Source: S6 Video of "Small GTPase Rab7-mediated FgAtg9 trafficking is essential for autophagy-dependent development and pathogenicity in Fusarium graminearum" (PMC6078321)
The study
The authors examine Atg9, a multi-spanning membrane protein of the autophagy machinery, in the wheat head blight fungus Fusarium graminearum. They use live imaging, gene deletion and biochemistry to ask where the protein is, how it moves, and what it does for the fungus. They also express the tagged protein in strains lacking individual Rab GTPases, which are regulators of membrane traffic.

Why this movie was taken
It shows GFP-tagged FgAtg9 (green) in a mutant lacking the FgRAB7 gene, in nutrient-rich medium (CM). Companion movies show wild type in the same medium and both strains under nitrogen starvation. A single panel shows a vegetative hypha; the green signal appears over a grey image of the hypha, probably transmitted light. Imaging was by laser scanning confocal microscope. The file has 29 frames; the printed clock runs from 0.193 s to 57.436 s, so frames are about 2 s apart on average. Scale bar 10 µm.

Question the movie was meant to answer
How is GFP-FgAtg9 distributed in hyphae without FgRab7, and how does it behave over about one minute?

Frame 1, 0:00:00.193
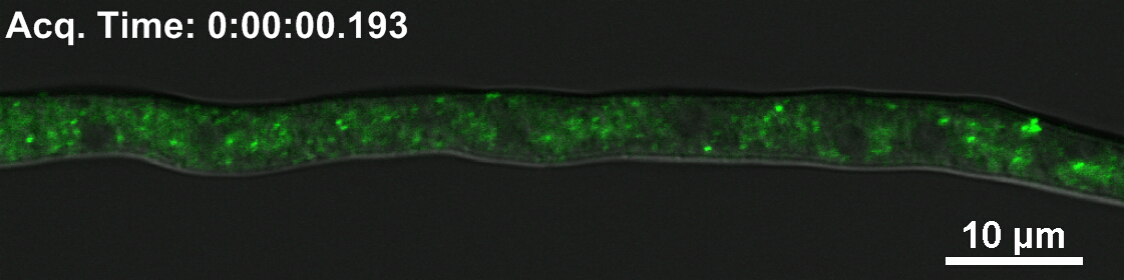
The GFP-FgAtg9 in this hypha is spread through the cytoplasm in two forms: a few bright puncta, single or in small clusters, over a mottled, dimmer background along the whole segment. Atg9 spans membranes several times, so the background is probably many vesicles too small to resolve, perhaps with some reticular membrane, rather than soluble protein. In yeast, Atg9 leaves the Golgi on vesicles tens of nanometres across, which help seed the autophagosome membrane while Atg2 supplies lipid and Atg9 scrambles it between leaflets. The bright puncta could therefore be vesicle clusters, Golgi or endosomal compartments, or assembly sites; GFP alone cannot separate these.

Rab7 normally drives fusion of late endosomes and autophagosomes with the vacuole, and in other fungi its loss fragments the vacuoles. The movie tests whether Atg9 carriers still disperse and travel without it. Rich medium should keep autophagy at a basal level, so this shows resting traffic.

The hypha, about 5 µm wide, has smooth, intact walls, with neither tip nor septum obvious. Rounded areas about 2 µm across exclude the protein and are probably nuclei or vacuoles. Puncta lie both near the cortex and deeper inside, with no single dominant compartment. Whether they move cannot be judged from one frame.

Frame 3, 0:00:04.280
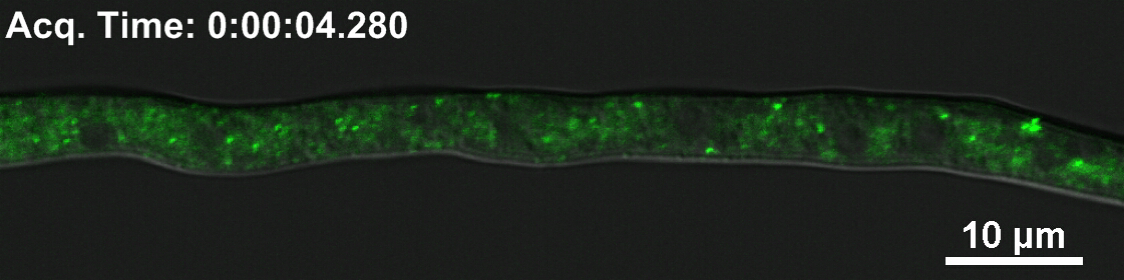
Most of the GFP-FgAtg9 pool stays put in the hypha lacking FgRab7, with only a minority of carriers visibly on the move. The large cluster near the bend and two puncta beside opposite walls each shift by no more than a few tenths of a micrometre in 4 s, as if tethered or carried on larger organelles. They are typical: about 95% of the twenty brightest puncta keep a neighbour-free match within 0.4 µm over these 4 s, against about 55% in the wild-type companion hypha. Much of the dimmer mottling between them also keeps its pattern from frame to frame, so most of the smaller carriers are held locally too, though some flicker is present and detector noise adds to it.

Some bright puncta do turn over. A close pair gains a third punctum about 1 µm away within the last 2 s, and another appears beside a round excluded area by 2 s and is still there at 4 s. Arrival along the hypha, entry from another depth or splitting could each explain these; 2 s sampling is too coarse to show a path. The excluded areas hold their positions, so bulk cytoplasmic flow is not driving the changes. Losing FgRab7 has therefore not frozen every Atg9 carrier, but the pool moves less than in that one wild-type hypha.

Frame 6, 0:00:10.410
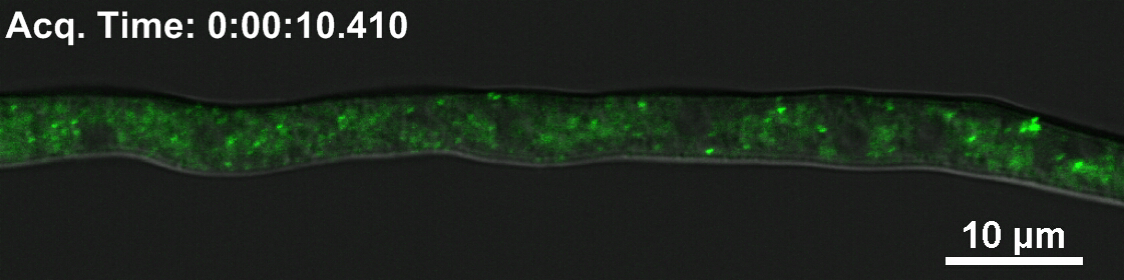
An Atg9 carrier makes a brief, local contact with the close pair while most sites hold their place. The third punctum moves a few tenths of a micrometre toward the pair, and by 6.3 s they form one elongated patch. By 8.4 s the pair is alone again. It does not brighten when the third punctum vanishes, so lasting fusion with transfer of all that Atg9 is unlikely; the carrier more probably moved out of the focal plane or away between frames. The dim, diffuse streak 1-3 µm beyond was already there before the contact broke and does not gain signal afterwards, so it does not mark the departing carrier.

At 10.4 s the pair resembles a small arc or ring, roughly 0.7 µm across. The two puncta may be patches on the membrane of one small organelle, such as a vacuole fragment, but this is near the resolution limit and appears in one frame only.

The cluster near the bend and the two wall-side puncta still barely shift over 6 s, which strengthens the case for tethering. Loss of FgRab7 therefore leaves some short-range Atg9 movement, with no sustained long-distance run evident.

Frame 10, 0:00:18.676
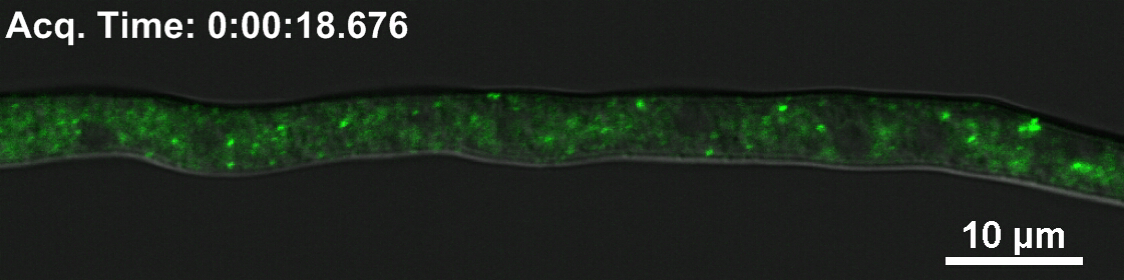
The paired GFP-FgAtg9 structure stays together as a unit while changing shape, which suggests one small organelle or two tethered carriers rather than a chance meeting. The arc seen at 10.4 s resolves into two puncta that stay about 0.5-0.8 µm apart through 16.5 s, then become a single bright, oblique patch by 18.7 s. Fusion would give this, but so would rotation of an organelle carrying two patches, or one punctum passing above the other. No ring recurs, so the earlier hint of a membrane outline is weaker.

The stationary class is also less fixed in brightness than in place. One wall-side punctum holds its site until 16.5 s, then loses about a quarter to a third of its signal within 2 s without leaving, by shifting in focus or shedding carriers; selective bleaching is unlikely, since its neighbours stay bright. A punctum near the opposite wall, about 6 µm along the hypha, does the reverse, brightening to a peak near 14.5 s. Two puncta in the hypha's shallow dip also look brighter at 18.7 s. The cluster near the bend remains anchored, and without FgRab7 the Atg9 content of fixed sites still fluctuates, with no long run resolved.

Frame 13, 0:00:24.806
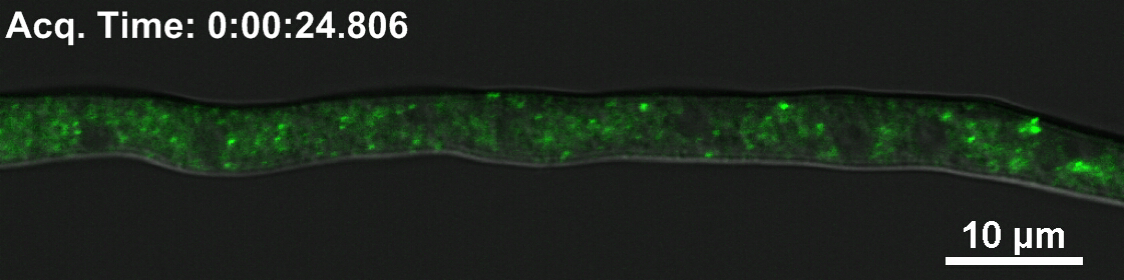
The paired GFP-FgAtg9 structure has come apart again, so its merger at 18.7 s was probably not lasting fusion. The compact patch stretches into an oblique bar about 1 µm long by 20.7 s, contracts into a dimmer, blocky patch by 22.8 s, and shows two unequal puncta about 0.6 µm apart at 24.8 s. All of this happens within about half a micrometre of the same site, as expected if an organelle carrying two Atg9-rich patches is turning, or if two tethered carriers are shifting past each other. Fission after a brief fusion, or replacement by another carrier between frames, remains possible.

The anchored cluster near the bend also has parts: from 20.7 s a gap separates a small satellite on its cortical side from the main body, though the cluster as a whole does not move. Nearer the pair, a diffuse patch near the hyphal wall sharpens into a punctum by 24.8 s, through either carrier clustering or movement into focus. Several wall-side puncta remain in place. Without FgRab7, Atg9 still undergoes local rearrangement around persistent sites, with no directed long-range run resolved.

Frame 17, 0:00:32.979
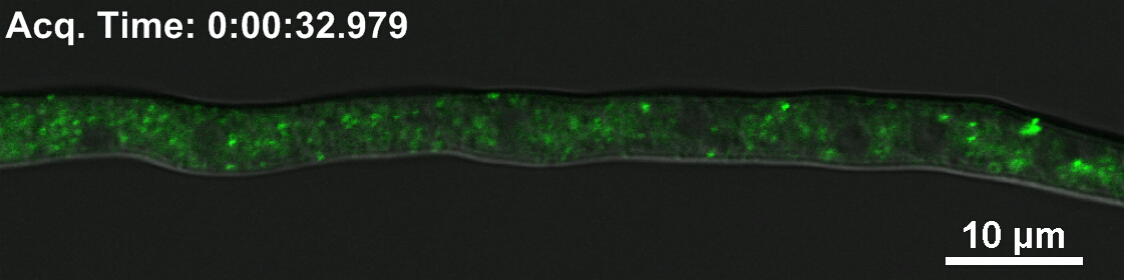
Atg9 carriers appear to gather beside the hyphal wall into a brighter punctum that then holds its place. Two weak puncta lie about 1 µm apart at 24.8 s and about 0.5 µm apart at 26.8 s. From 28.9 s a single bright punctum occupies that site, and it stays within a few tenths of a micrometre through 33.0 s. This fits clustering or tethering at a cortical site, though fusion, or one carrier leaving focus as the other brightens, would look similar. Other sites lose signal. Another punctum near the same wall is gone by 26.8 s, and the one that has sat beside a round excluded area since 2 s falls to about half its brightness by 28.9 s and does not recover. Beside the excluded area nearest the bend, a punctum dims by about half at 26.8 s but is bright again by 33.0 s.

The unequal pair keeps rearranging locally. It dims, becomes a rounded patch with a hint of a ring at 30.9 s, then spreads into a lumpy cluster. This modestly revives the idea of Atg9 patches on a small organelle, but several unresolved carriers explain it as well. The bend cluster remains anchored while its satellite merges back into the main body. Without FgRab7, the Atg9 content of individual sites can therefore still change over seconds, again with no long run resolved.

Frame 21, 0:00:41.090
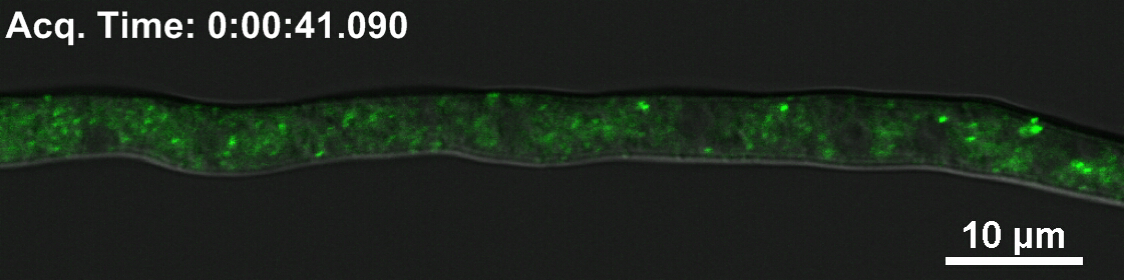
Sites rich in FgAtg9 outlast the arrangement of Atg9 within them. The cortical punctum that formed by 28.9 s stays beside the wall but resolves into two spots about 0.5 µm apart at 37-39 s, then appears as one bright oblique streak at 41.1 s. That weakens the case for fusion when it formed; tethered carriers shifting past each other, or a turning organelle with two patches, fit better. The nearby lumpy cluster likewise condenses and spreads without leaving.

The anchored bend cluster reopens the gap to its satellite at 35.0 s, as it had before 28.9 s, so the two parts separate and rejoin repeatedly; tilt, or tethered parts shifting, would do this. More than 20 µm along the hypha and beside the opposite wall, a punctum loses about half its peak brightness and turns diffuse at 37.1 s, then is compact and bright again at 41.1 s. Its summed signal falls by only about a third or less, so a focus shift or loosening of clustered carriers fits better than emptying and refilling. A punctum near the bend brightens in place beside a round excluded area. Without FgRab7, local remodelling continues, still with no resolved long run.

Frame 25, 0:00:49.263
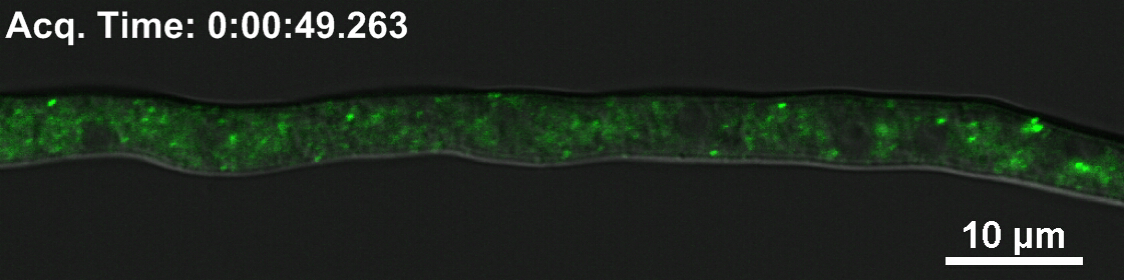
FgAtg9 keeps redistributing at persistent sites, and two neighbours now change in opposite directions. The lumpy cluster is an elongated patch at 41.1 s, loosens at 43.1 s, then becomes a single compact punctum at 45.2 s that stays bright and nearly still through 49.3 s. The cortical streak beside the opposite wall meanwhile shortens and dims without leaving its site. Carriers may be clustering at one site and dispersing from the other, but tilt or focus changes would look alike, and no carrier is seen passing between them.

Elsewhere, the wall-side punctum that had turned diffuse and recovered is bright through 47.2 s and missing at 49.3 s, while a similarly bright punctum appears beside the same wall about 43 µm away. The new one lies within half a micrometre of a dim spot already visible, so local arrival or entry into focus is more likely than one carrier's run. Another wall-side punctum brightens by 43.1 s and drifts only a few tenths of a micrometre. The bend cluster stays anchored, and the gap to its satellite is shallower by 49.3 s, which favours tethered parts shifting over permanent separation.

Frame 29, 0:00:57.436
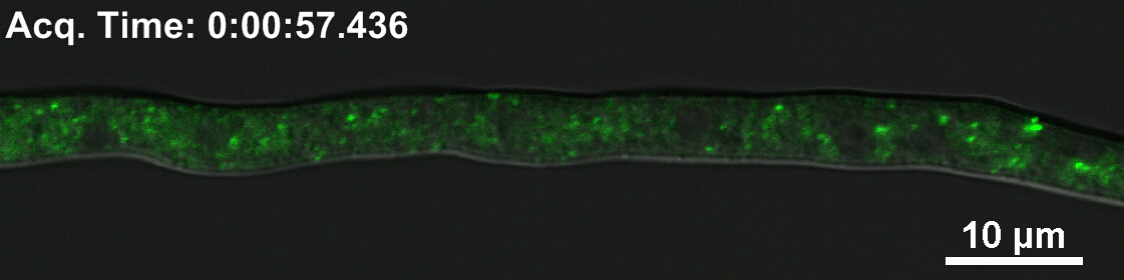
The resting pattern holds to the end: sites rich in FgAtg9 keep their places while their contents shift. The compact punctum that formed by 45.2 s is still within a few tenths of a micrometre of its site. A smaller spot shows about 0.8 µm from it at 53.4 s and is indistinct again by 55.4 s, consistent with a passing carrier, a recurring partner patch or a brief change in focus. About 2 µm away, a diffuse patch draws out into a streak and then becomes lumpy, while the cortical site opposite stays dim but present.

The wall-side punctum that brightened at 49.3 s is only slightly dimmer at 57.4 s, so it is not a momentary flash, and the one lost at 49.3 s does not return. A patch beside a round excluded area becomes compact and bright. The bend cluster stays anchored, its satellite merging briefly at 53.4 s and showing again afterwards.

Without FgRab7, Atg9 stays dispersed but mostly confined. Over the minute about 70% of the brightest puncta still have one within 0.4 µm of their starting place, against about 25% in the wild-type companion hypha, which points to reduced movement, from one hypha of each. No long run is resolved, although fast runs between frames could be missed.

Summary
GFP-FgAtg9 in this hypha sits on many small membrane carriers, seen as bright puncta over a dimmer, mottled background. In yeast, Atg9 vesicles help seed autophagosomes, and Rab7 acts later, in fusion with the vacuole. Dispersed Atg9 without FgRab7 in rich medium is compatible with that order but does not prove it.

From 0.2 to 57.4 s, a cluster near the bend and several wall-side puncta hold their places, and much of the dim pattern between them persists too. Local remodelling continues on this largely fixed map. A close pair meets a third punctum at about 6 s, compacts by 18.7 s and separates again by 24.8 s. A cortical punctum forms by 28.9 s, resolves into two spots at 37-39 s and later dims. A loose cluster condenses by 45.2 s and stays near its site. A punctum beside an excluded area lasts from 2 s to about 25 s and then fades. One wall-side punctum is lost by 49.3 s, as another lights up 43 µm away and stays. A patch beside a different excluded area is compact and bright at 57.4 s. Excluded areas stay put, so bulk flow is not moving the carriers.

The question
Without FgRab7, GFP-FgAtg9 remains in dispersed puncta along the whole visible segment, both near the cortex and deeper, with no single dominant compartment; the frames at 0.2, 24.8 and 57.4 s show this. Its behaviour is local: puncta shift by about a micrometre or less, regroup, brighten or dim (4-10, 18-25, 27-41 and 43-57 s), and no long directed run is resolved, though 2 s sampling and one focal plane could miss one. About 93% of the brightest puncta stay within 0.4 µm over 2 s and about 70% over 57 s. In the wild-type companion in the same medium, imaged at the same interval, the figures are about 60% and 25% (chance is under 10%), and its puncta are sparser against a darker background. Loss of FgRab7 therefore appears to reduce Atg9 movement and make its distribution more even, although each movie shows one hypha. Under nitrogen starvation, the wild-type companion carries much of the signal in large round bodies, probably vacuoles, and the mutant companion does not, which fits a block in delivery to the vacuole.

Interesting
1. Loss of FgRab7 resembles loss of actin in its effect on Atg9 movement. In the companion movie with the actin drug latrunculin A, nearly all bright puncta stay within 0.4 µm over 2 s, against about half with solvent alone. FgRab7 may be needed to make, or to couple to actin, the carriers that travel. Other work found that endosomes could not be detected with FM4-64 in ΔFgrab7 and that FgRab7 recruits the retromer subunit FgVps35 to endosomes (PMC10441910), and yeast retromer mutants alter Atg9 distribution (PMC10196871). Confidence in the slowing is moderate and in the cause low; more hyphae, faster imaging and an actin marker in the mutant would test it.

2. Paired puncta about 0.5-0.8 µm apart join and separate within less than a micrometre of one site. They may be Atg9 patches on one small organelle, perhaps a fragmented vacuole or a residual endosome. Confidence is low, since the ring hints at 10.4 and 30.9 s are near the resolution limit. Super-resolution imaging with endosome, Golgi and vacuole-membrane markers would test it.

3. The bend cluster stays anchored for the whole minute, and its satellite separates and rejoins repeatedly: apart at 20.7-26.8 s, merged by 33.0 s, apart again from 35.0 s with a brief merger at 53.4 s. It could be a Golgi compartment, an assembly site or stalled carriers. Its persistence is certain, but its identity is unknown, and its core is too bright on this display to read changes in amount. Co-imaging with Atg8, Atg2 and Golgi markers in both strains would identify it and show whether it depends on FgRab7.

